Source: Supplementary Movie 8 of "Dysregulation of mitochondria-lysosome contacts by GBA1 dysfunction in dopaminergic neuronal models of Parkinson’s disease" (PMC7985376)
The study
The authors use live imaging to examine sites where mitochondria and lysosomes meet in human midbrain dopaminergic neurons grown from induced pluripotent stem cells. They compare neurons from Parkinson's disease patients carrying a mutation in GBA1, which encodes the lysosomal enzyme β-glucocerebrosidase, with CRISPR-corrected isogenic controls.

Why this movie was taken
It shows the patient genotype (heterozygous 84GG GBA1 mutation); a companion movie shows the corrected control. Mitochondria are red (Mito-RFP) and lysosomes green (Lyso-GFP). It is a single-panel, two-colour confocal time-lapse of a small cropped square on a black background. The white arrow marks the site the authors followed and may change position between frames. Frames are 2 s apart; the printed clock (min:s) runs from 00:00 to 01:56. Playback is stated as 5 frames/s (10x speed). Scale bar 500 nm. The neuronal compartment is not stated.

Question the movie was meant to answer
How do the mitochondrion and lysosome at the marked site behave relative to each other over the recording, and for how long are they together, if at all?

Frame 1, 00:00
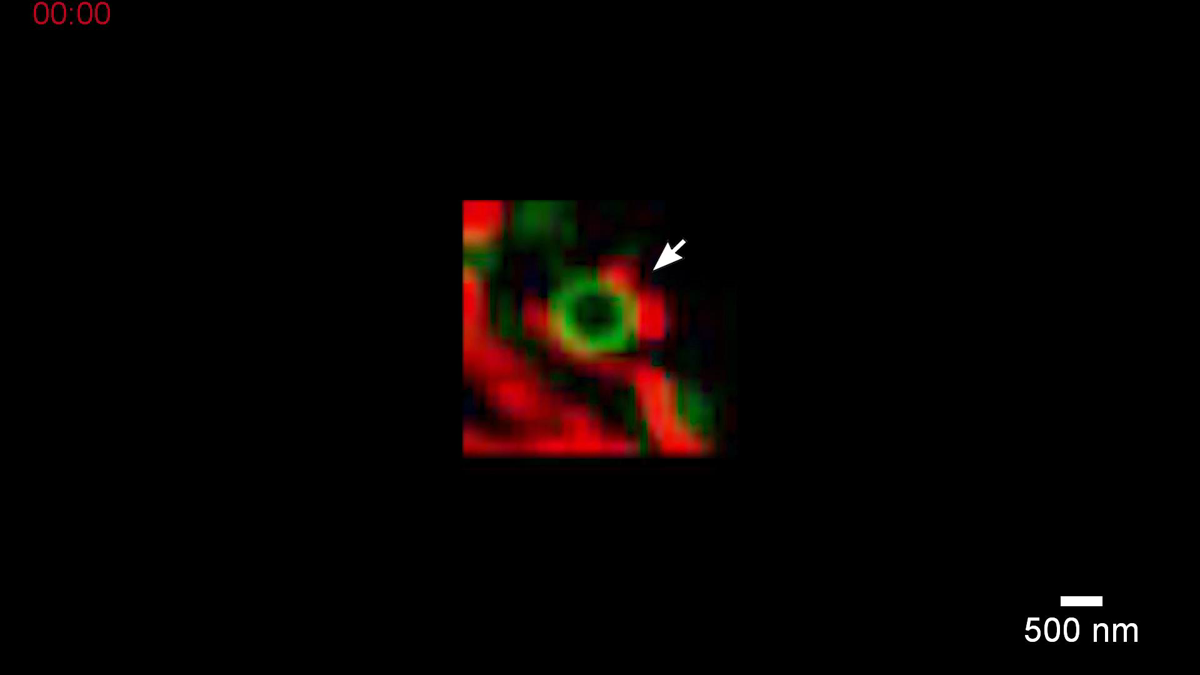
A lysosome sits pressed against mitochondria in a human dopaminergic neuron. Lyso-GFP outlines it as a ring about 1 µm across around a dim lumen, so the reporter is probably in the limiting membrane. Mito-RFP marks two small profiles against the lysosome's rim near the arrow, another on the opposite side, and a thin strand passing beneath that leads into a longer mitochondrion. These could be separate mitochondria or parts of one that curves in and out of the focal plane.

In other cells, such contacts are membrane tethers about 10 nm wide that let the organelles exchange lipids, calcium and other metabolites without fusing. GTP-bound Rab7 on the lysosome promotes tethering. Mitochondrial Fis1 recruits TBC1D15, which drives Rab7 to hydrolyse its GTP and so releases the pair. The patient's GBA1 mutation reduces β-glucocerebrosidase activity, so glucosylceramide may build up in the lysosome; the experiment asks whether this changes how long contacts last.

The pair is already together at 00:00, so contact began before recording and any duration measured will be a minimum. Light microscopy cannot resolve a tether, and the lysosome lies in a crowded mitochondrial neighbourhood, so one frame cannot separate tethering from chance proximity. The stronger test is whether they stay together, especially if they move.

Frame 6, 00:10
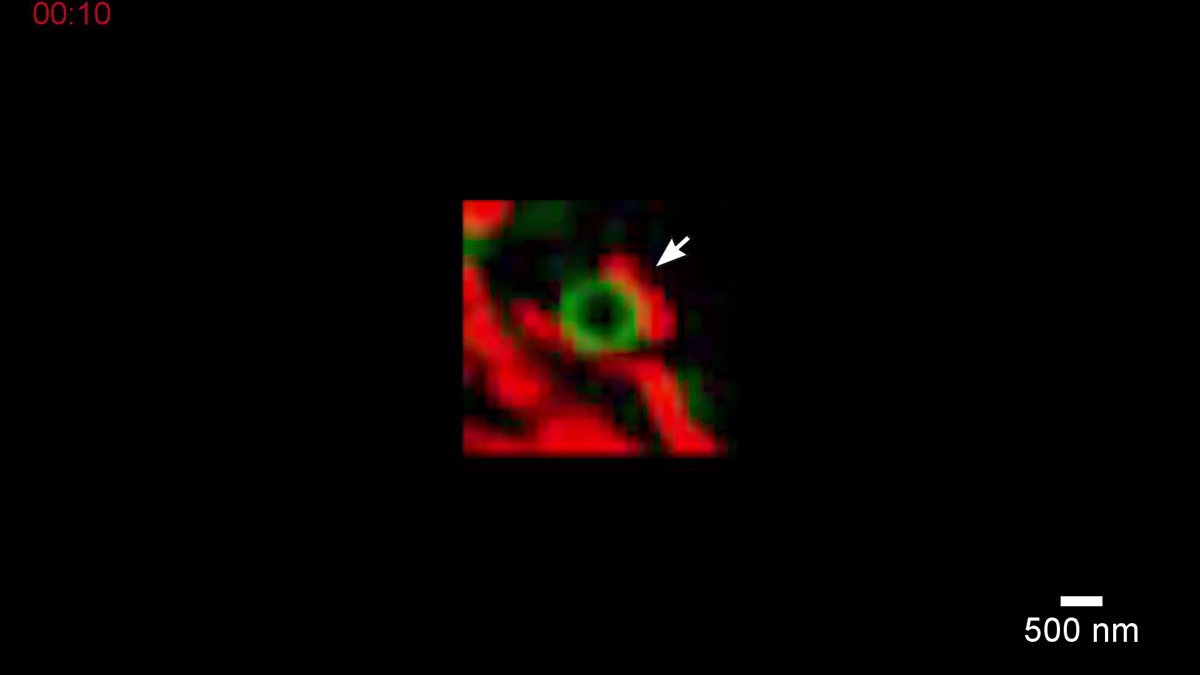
The lysosome and the mitochondrion at the arrow stay together through these 10 s, with no gap opening between them in any frame. The two Mito-RFP profiles beside the rim join from about 00:06, and by 00:10 they form one continuous crescent curved around that side of the lysosome. This favours a single bent mitochondrion, part of which was dim or out of focus at first, over two separate ones. Fusion of two neighbours is possible but cannot be told apart here.

A mitochondrion that follows the lysosome's curve offers a longer stretch of membrane for tethers, which fits a real contact better than a glancing touch. Signal overlap along the inner edge is expected from blur at this scale and does not mean the membranes have merged.

The pair shifts by only about 0.1 µm, and nearby mitochondria shift similarly, so this shared movement is not yet evidence of tethering. The minimum contact time is now 10 s.

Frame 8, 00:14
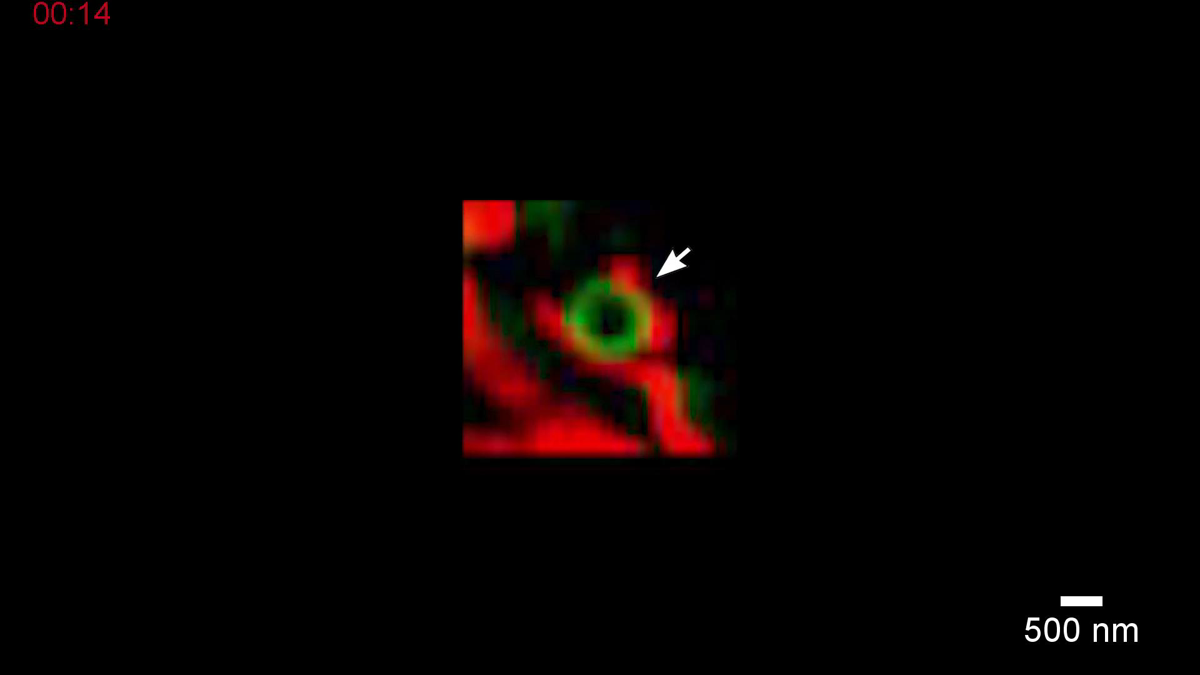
The lysosome stays pressed against the mitochondrion at the arrow while shifting about 0.1 µm toward it, so the contact holds for at least 14 s. The crescent's outer edge barely moves as the lysosome's rim pushes into it. The Mito-RFP signal thins midway along the crescent and again looks like two profiles, both still against the rim. This could be a bent mitochondrion partly overlapped by the lysosome or tilting out of focus. Fission is possible but not shown, and the return of two profiles weakens the earlier case for a single mitochondrion.

The mitochondrial profile on the opposite side follows the lysosome, while the larger mitochondria beyond it do not, so the space between them widens. This is the first hint that movement is coupled rather than shared drift, though a shift this small is weak evidence for tethering. The strand beneath now follows the lower rim more closely, so mitochondria border most of the lysosome. Such close packing could also hold it in place without tethers.

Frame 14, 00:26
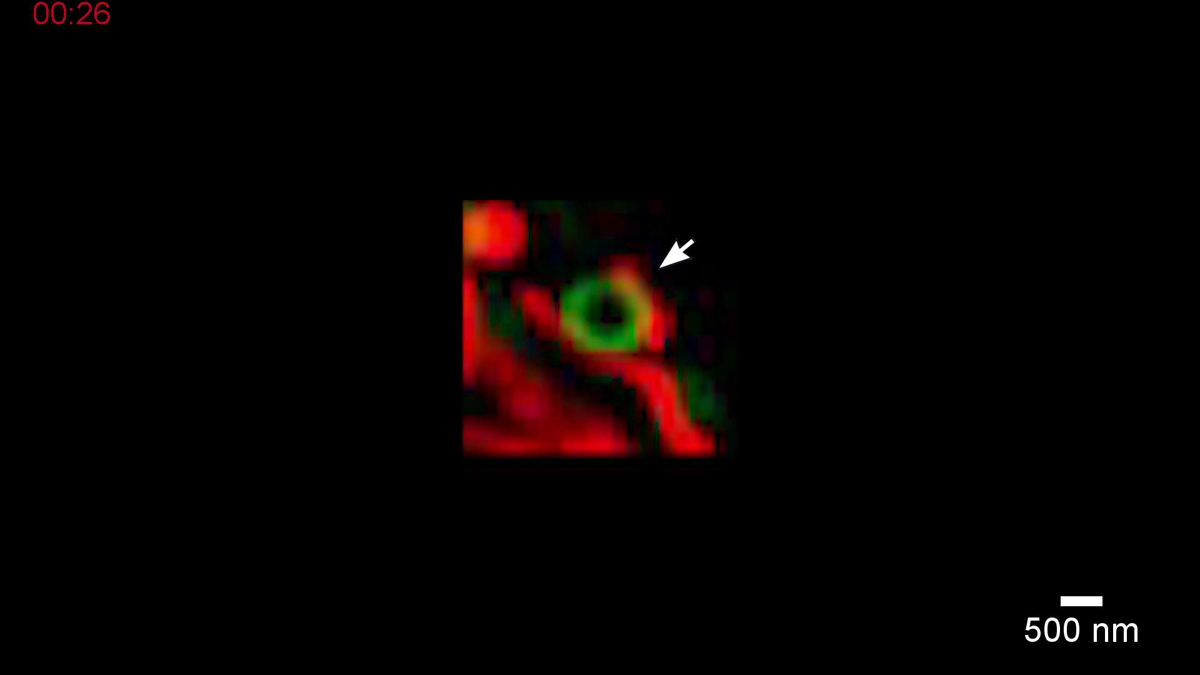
The lysosome keeps its contact with the mitochondrion at the arrow, now for at least 26 s, although the mitochondrial side keeps changing. The upper Mito-RFP profile fades to a faint cap on the rim at 00:20-00:22, then returns by 00:26 as part of a crescent that joins the lower profile again. The lower profile never leaves the rim, so the pair does not visibly separate. Because the fading reverses within seconds, that part of the mitochondrion probably tilted or slid out of the focal plane. This again favours one bent mitochondrion over fission and refusion, without proving it.

The lysosome jumps just over 0.1 µm at 00:20 and is back by 00:22; the longer mitochondrion jumps with it, so this is not evidence of coupling to the arrowed partner. The profile on the opposite side lengthens from 00:18 into a short rod that appears to run under the lysosome into the strand beneath, so those two are probably one mitochondrion. Its outer end now reaches away from a lysosome whose net shift is under 0.1 µm, which weakens my earlier hint of coupled movement. Persistence supports a stable contact, but crowding could still hold the lysosome in place.

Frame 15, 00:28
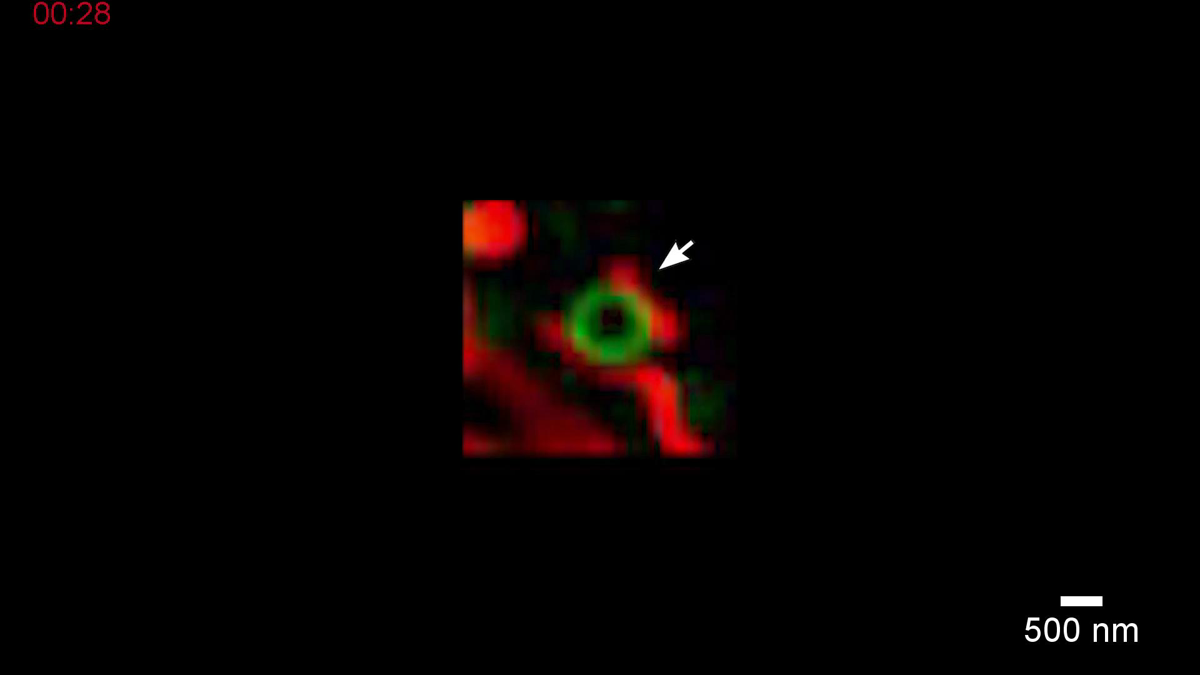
The lysosome keeps its contact with the mitochondrion at the arrow, now for at least 28 s, even as it shifts a little over 0.1 µm away from the upper part of the crescent and toward the strand beneath. The upper Mito-RFP profile does not travel with it: its tip stays in place and now projects further beyond the rim, while its base still touches. The overlap along the rim narrows, but no gap opens, and a thin band of Mito-RFP still links the upper and lower profiles. The mitochondrion may be pivoting or flexing on a retained attachment, though blur could hide a small separation.

The rod on the opposite side shortens to a stub against the rim, its outer end drawing in by roughly 0.4 µm. That is more than the lysosome moved, so the rod probably bent or tilted out of focus rather than being towed. Neither side therefore gives clear evidence of coupled movement.

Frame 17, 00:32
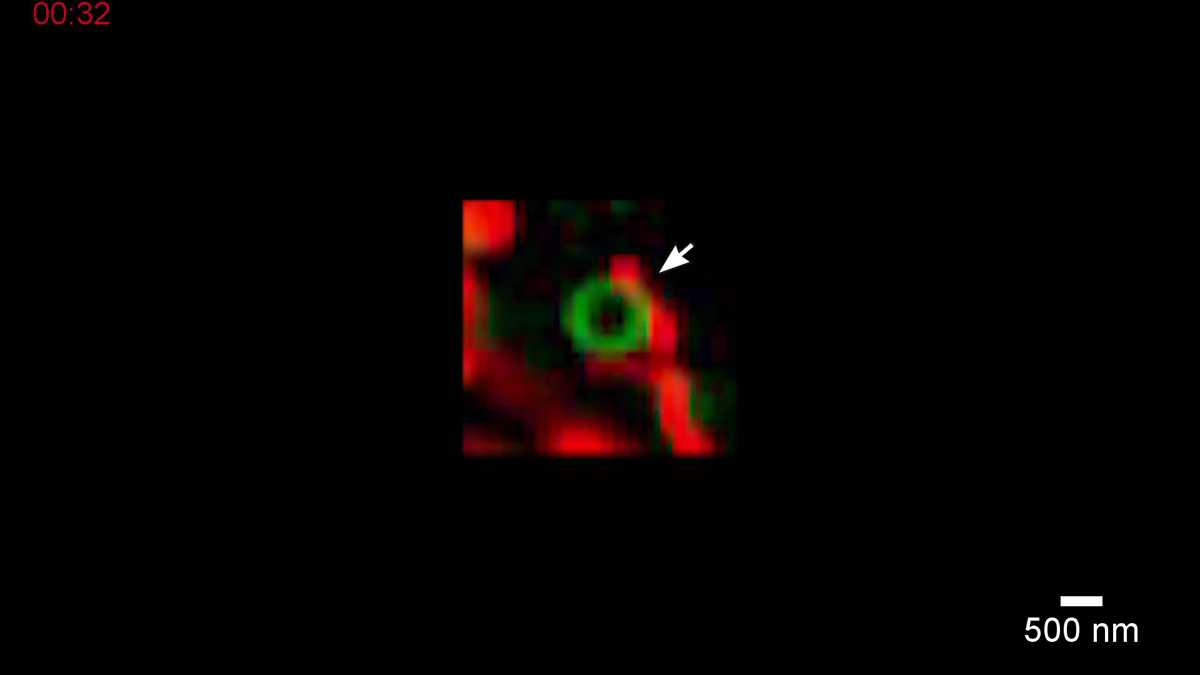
The lysosome stays against the mitochondrion at the arrow, now for at least 32 s, while its neighbour on the opposite side is lost from view. The stub there is gone by 00:30, when the strand beneath reaches round the lower rim, and by 00:32 that strand is shorter and dimmer. The stub probably swung under the lysosome or left the focal plane, consistent with stub and strand being one mitochondrion.

This weakens the idea that crowding alone holds the lysosome in place: one flank now looks open, yet it does not drift that way. It shifts only about 0.1 µm, away from the strand, and keeps its border with the crescent. Unlabelled structures or mitochondria out of focus could still confine it.

The crescent's lower profile also stretches toward the longer mitochondrion, with dim Mito-RFP bridging them. They may be one mitochondrion curving past the lysosome, though blur between close neighbours could look the same.

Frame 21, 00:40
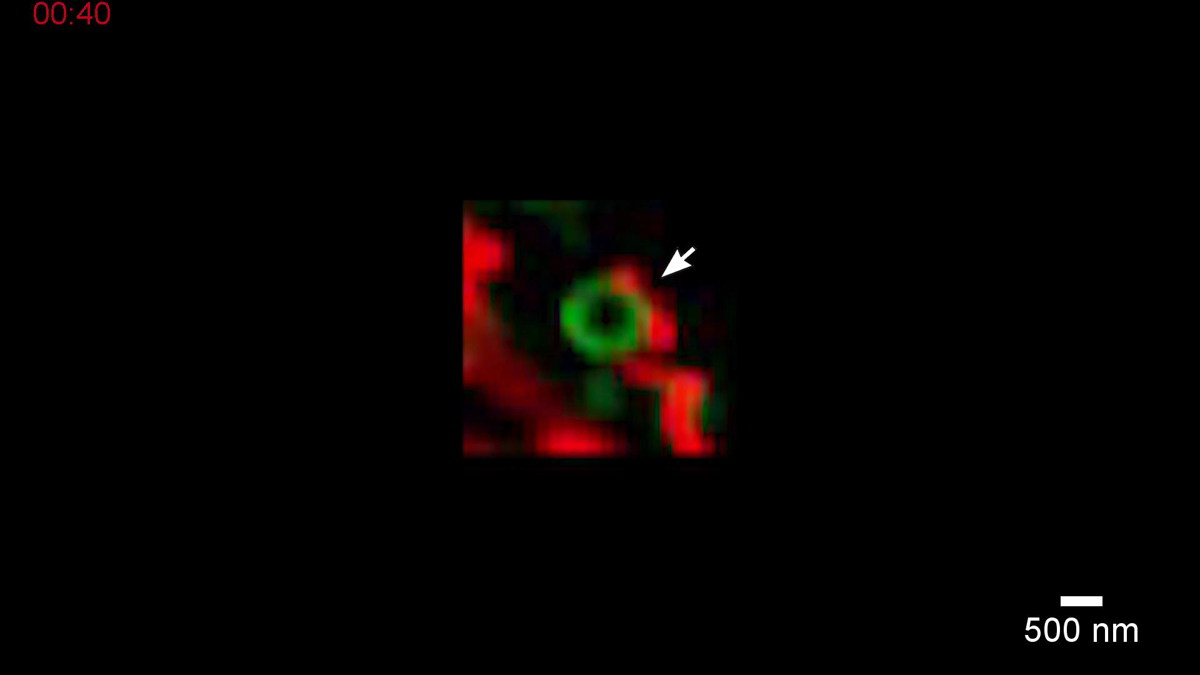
The lysosome keeps its contact with the mitochondrion at the arrow, now for at least 40 s, while other mitochondria pull back from it. The crescent and the longer mitochondrion look joined at 00:36, but at 00:38 and 00:40 a narrow darker gap appears, where Mito-RFP falls to just under half. The strand beneath shortens and now forms a bent end on the longer mitochondrion. This weakens my earlier suggestion that crescent and longer mitochondrion are one: they may be neighbours whose blurred edges overlapped, although the gap is too shallow to exclude a thin link, a link leaving focus or fission.

Much of the lower rim is now free of Mito-RFP, yet the lysosome moves less than 0.1 µm and stays beside the crescent, whose upper tip sits closer to the rim again. Selective retention of this partner favours tethering over crowding, without proving it.

A faint Lyso-GFP patch appears just below the lysosome at 00:40, probably a second small lysosome entering focus; a bud or tubule cannot be judged from one frame.

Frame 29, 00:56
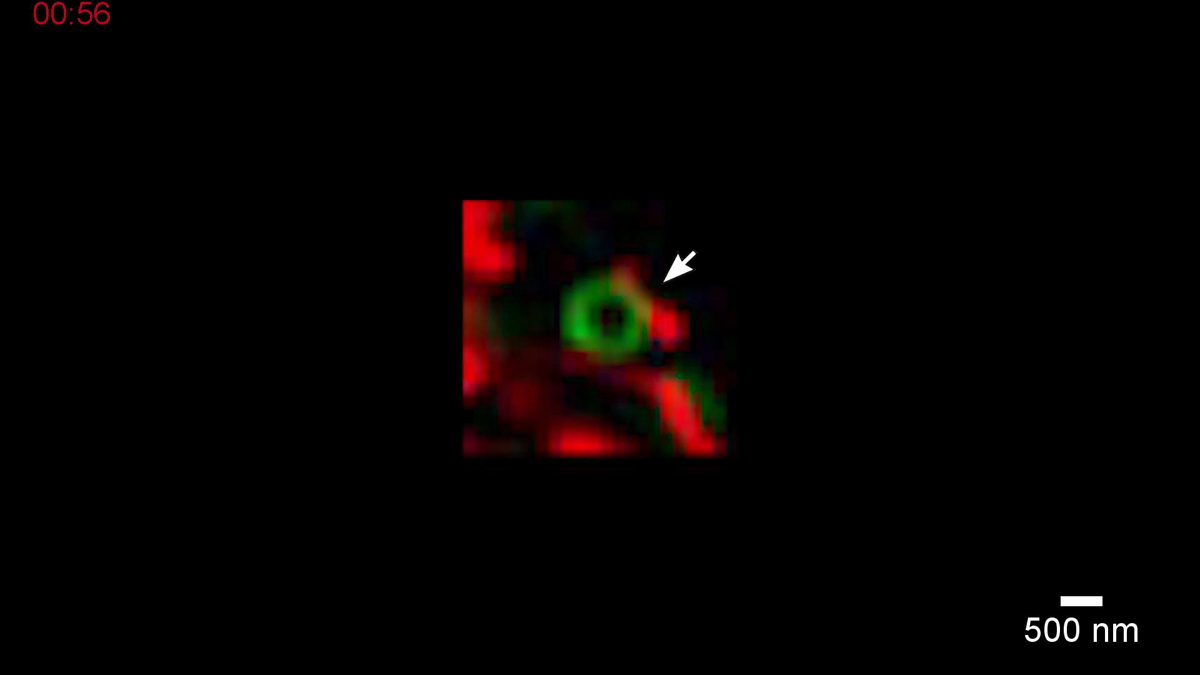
The lysosome keeps its mitochondrial partner at the arrow, now for at least 56 s, but on a smaller visible footprint. The crescent is continuous at 00:46. By 00:48 its upper half has faded to a faint trace on the rim, leaving a compact lower profile, as the lysosome shifts 0.1 µm toward its partner; it returns by 00:50. The upper part stays dimmer than before, joined to the lower profile mainly by mixed signal along the rim. This resembles the reversible fade at 00:20, so the mitochondrion probably tilted or slid partly over or under the lysosome; fission remains possible. The lower profile sits about 0.1 µm further out, yet its inner edge still meets the rim at 00:56. No release is visible.

The longer mitochondrion straightens, and by 00:56 a clean gap parts it from the arrowed profile, supporting two separate mitochondria. Dim Mito-RFP spreads back under the lysosome from 00:48, which weakens my case for selective retention, since the lower neighbour may only have left focus.

The lysosome's lower rim swells at 00:42; by 00:44 the rim is even again and a Lyso-GFP patch lies beside the longer mitochondrion, overlapping it at 00:46 and beyond it by 00:48. One small lysosome may have brushed the larger one and moved on, though several could be passing through focus. The even rim gives no sign of lasting fusion.

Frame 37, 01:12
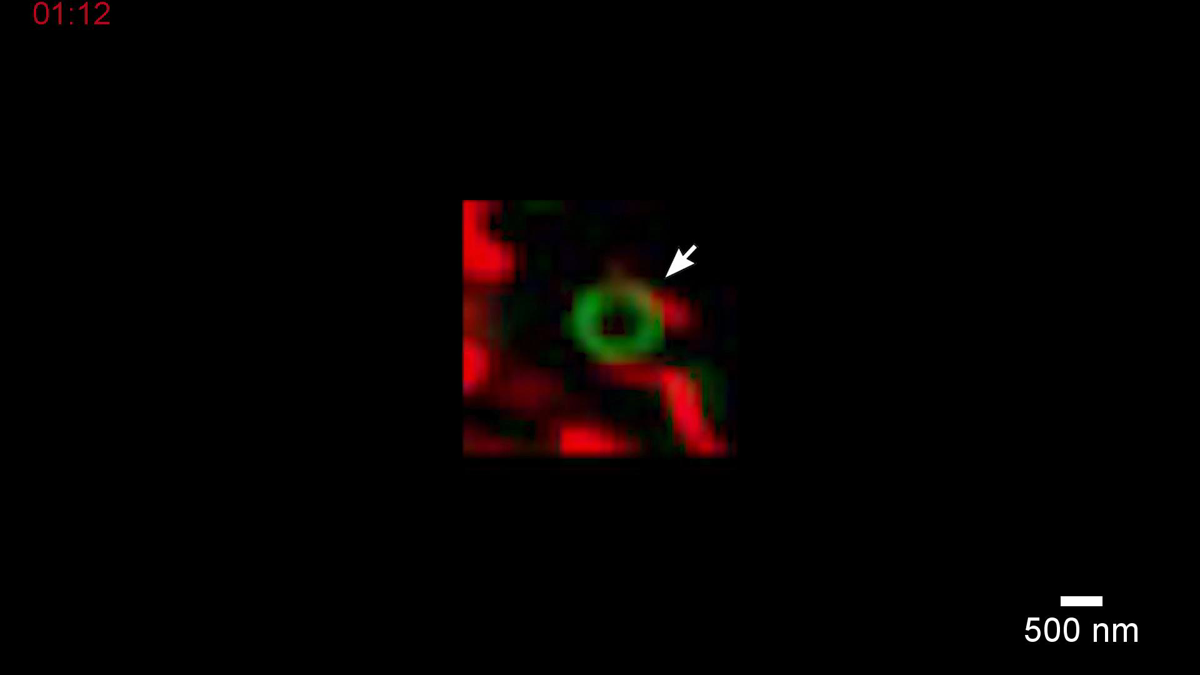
The lysosome keeps its contact with the mitochondrion at the arrow, now for at least 72 s, although the place where they touch moves. The lysosome dips roughly 0.2 µm toward the lower mitochondrion at 00:58 and is back by 01:00. The partner shifts by less than half as much, yet no gap opens. By 01:12 the Mito-RFP profile has slid about 0.15 µm around the rim toward its upper shoulder, becoming a dimmer wedge, while the lysosome edges slightly the other way. A flexible or renewing set of tethers could allow such sliding, but so could two organelles merely held side by side. The upper half of the old crescent remains only a faint cap.

The strand beneath the lysosome brightens into a bent end of the longer mitochondrion, supporting my correction that the lower neighbour had only left focus. A dark gap still separates it from the arrowed profile, favouring separate mitochondria.

In other cells, stable contacts average about 60 s but have been recorded for up to 13 min (PMC11772484), so 72 s is not in itself unusual, and one neuronal pair cannot show that the mutation prolongs contacts.

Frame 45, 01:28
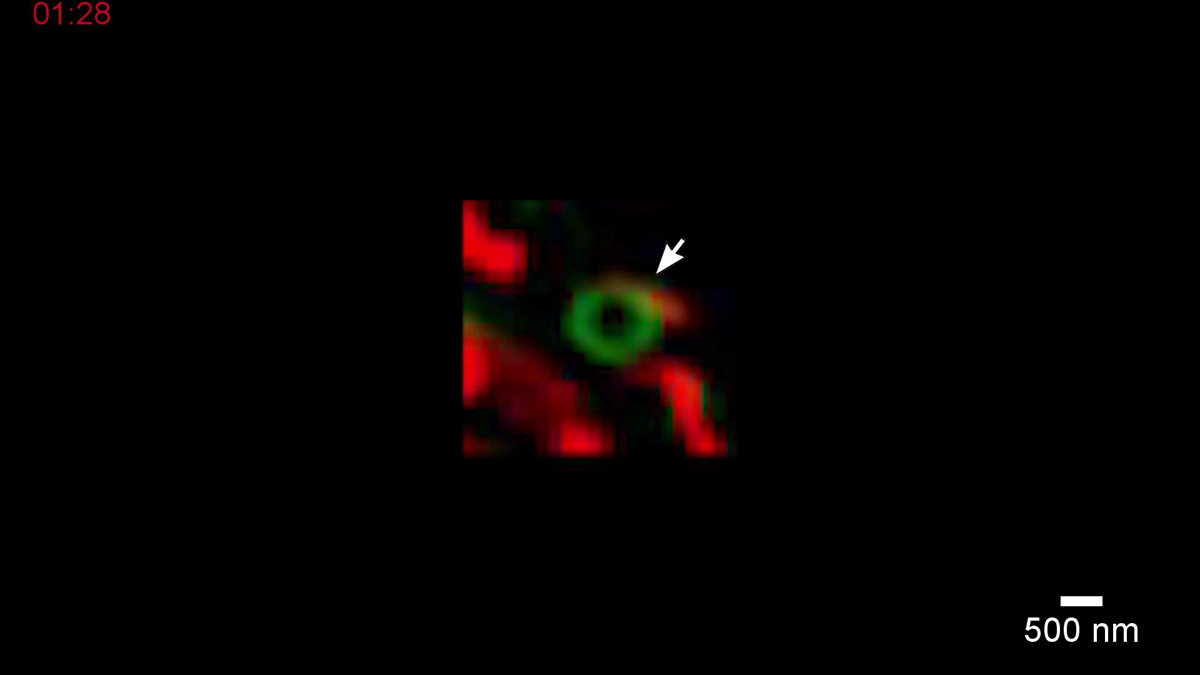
The lysosome keeps its contact with the arrowed mitochondrion, now for at least 88 s, through its largest excursion so far. First, at 01:14-01:16, the end of the longer mitochondrion brightens about twofold into a lobe pressed on the lower rim, then dims by 01:18. The lysosome hardly moves meanwhile, so a second mitochondrion can touch it without displacing it. The arrowed profile slides back down the rim by 01:16, so its climb was not lasting.

Between 01:22 and 01:26 the lysosome moves about 0.4 µm away from the upper cap and toward the longer mitochondrion, returning by 01:28. The cap stays behind as a distinct Mito-RFP profile, barely touching the rim if at all, while the shoulder profile moves at most 0.1 µm but remains in contact. On the lysosome's return, both profiles form a crescent again. The mitochondrion is therefore not towed. A flexible tether could pull the lysosome back, but so could motors or surrounding cytoplasm. The re-formed crescent favours one bent mitochondrion partly overlapped by the lysosome.

A thin Mito-RFP strand borders the opposite flank at 01:20-01:24, apparently linking neighbouring mitochondria, and is gone by 01:26. My earlier "open" flank may thus have held mitochondria out of focus, so confinement remains plausible. A second lysosome appears among the mitochondria beyond that flank from 01:16 and fades by 01:28, without visibly displacing the pair.

